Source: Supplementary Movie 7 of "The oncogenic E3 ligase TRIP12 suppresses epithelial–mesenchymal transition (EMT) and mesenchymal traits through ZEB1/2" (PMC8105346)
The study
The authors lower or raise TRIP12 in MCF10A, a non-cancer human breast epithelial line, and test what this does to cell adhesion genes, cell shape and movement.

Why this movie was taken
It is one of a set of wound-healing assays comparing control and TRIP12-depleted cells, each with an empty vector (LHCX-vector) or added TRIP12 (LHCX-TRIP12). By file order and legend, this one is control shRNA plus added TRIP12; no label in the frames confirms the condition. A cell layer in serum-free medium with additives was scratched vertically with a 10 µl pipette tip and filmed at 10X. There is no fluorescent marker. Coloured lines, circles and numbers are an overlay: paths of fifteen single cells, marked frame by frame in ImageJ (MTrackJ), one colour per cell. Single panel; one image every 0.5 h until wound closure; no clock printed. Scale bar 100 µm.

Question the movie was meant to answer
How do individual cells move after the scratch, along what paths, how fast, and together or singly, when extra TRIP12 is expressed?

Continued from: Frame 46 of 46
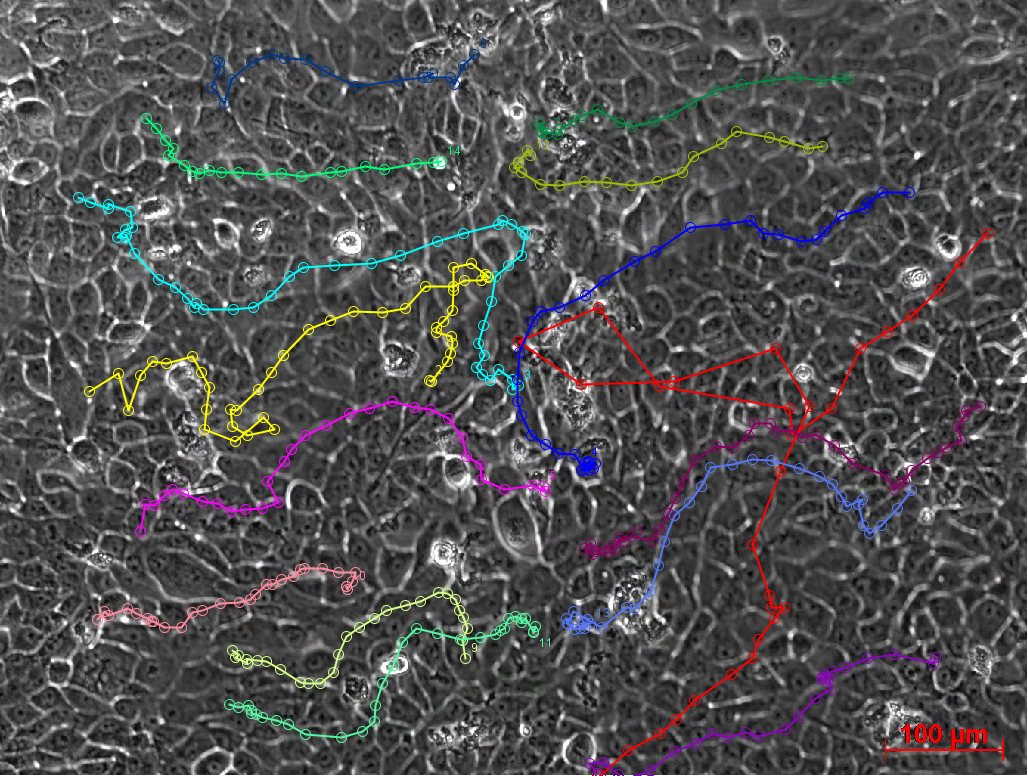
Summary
MCF10A cells close a wound by crawling into free substrate while staying joined, so edge cells lead and contacts restrain them. After scratching, the edges faced each other across about 650–700 µm. Over the first 3 h most of the sheet barely advanced, while a few cells polarized singly. By 6 h cell 1 had broken free, compacted and crawled fast behind a small lamella, then returned. From about 9 h, both fronts and the cells behind them moved gapward, at 20–40 µm/h rising to 40–60 µm/h by 12–13.5 h. The fronts met mid-wound at 13.5 h. Cells at the seam then slowed or turned toward the remaining hole, which thin lamellae had largely covered by 17.5 h. Borders crossed the last patch by 19.5 h. By 22.5 h the sheet was cobblestone-like, with small local movements and no common heading. This fits contact inhibition of locomotion, although crowding and pulling by neighbours probably contribute; junctions and forces were not imaged.

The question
Partly. In this presumed control-plus-TRIP12 movie, most tracked cells migrate collectively, on long, fairly persistent and often parallel paths toward the gap, at about 20–60 µm/h (frames 19–28). After contact, paths bend along the seam or converge on the last hole (frames 28–36), then collapse into jitter or wandering (frames 40–46). Single-cell movement is real but exceptional and reversible: cell 1 covered roughly 170 µm/h while free (frames 9–13), and untracked cells also escaped. The paper's vector-control movie looks much the same: a cohesive sheet with an occasional tethered escape and tracks turning along the seam, closing a slightly wider wound in no more time. With TRIP12 depleted, by contrast, cells enter the gap singly and some of it is still open at 17.5 h; adding TRIP12 back gives an in-between picture. Normal TRIP12 thus appears to support cohesion, while extra TRIP12 adds nothing obvious. These are single fields, and fifteen chosen cells with staggered tracks do not fairly sample the sheet; replicates and TRIP12 levels are needed.

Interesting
First, cell 1 moved fastest while compact, with a ruffling fan that swung round as it reversed, then elongated and slowed beside the sheet. Release from neighbours probably lets it crawl at full speed; drift is unlikely, though half-hour gaps hide detail. Minute-scale imaging with labelled actin, plus Arp2/3 or ROCK inhibition, would test this.

Second, cell 4 turned almost 90° at the seam toward free space, and cell 3 later ran along it. The turns are clear, and occur in the vector control too; repolarization by contact is moderately likely, but neighbours could pull. Traction microscopy, a Rac biosensor and E-cadherin blockade could separate these.

Third, one broad left-front cell crossed the gap by 12 h at up to 150 µm/h, left the opposite front again, spread over the last hole, and became a sphere (frame 36). It stayed round for about 2.5 h, then respread as one large cell without visible daughters, whereas other rounded cells flattened within an hour. Identity through the rounding is likely, not certain. Failed mitosis or transient detachment could explain it; histone and membrane labels would decide. In HeLa cells, TRIP12 overexpression delays mitotic entry and leaves most cells unable to divide (PMC6972862), so its frequency across conditions merits counting.

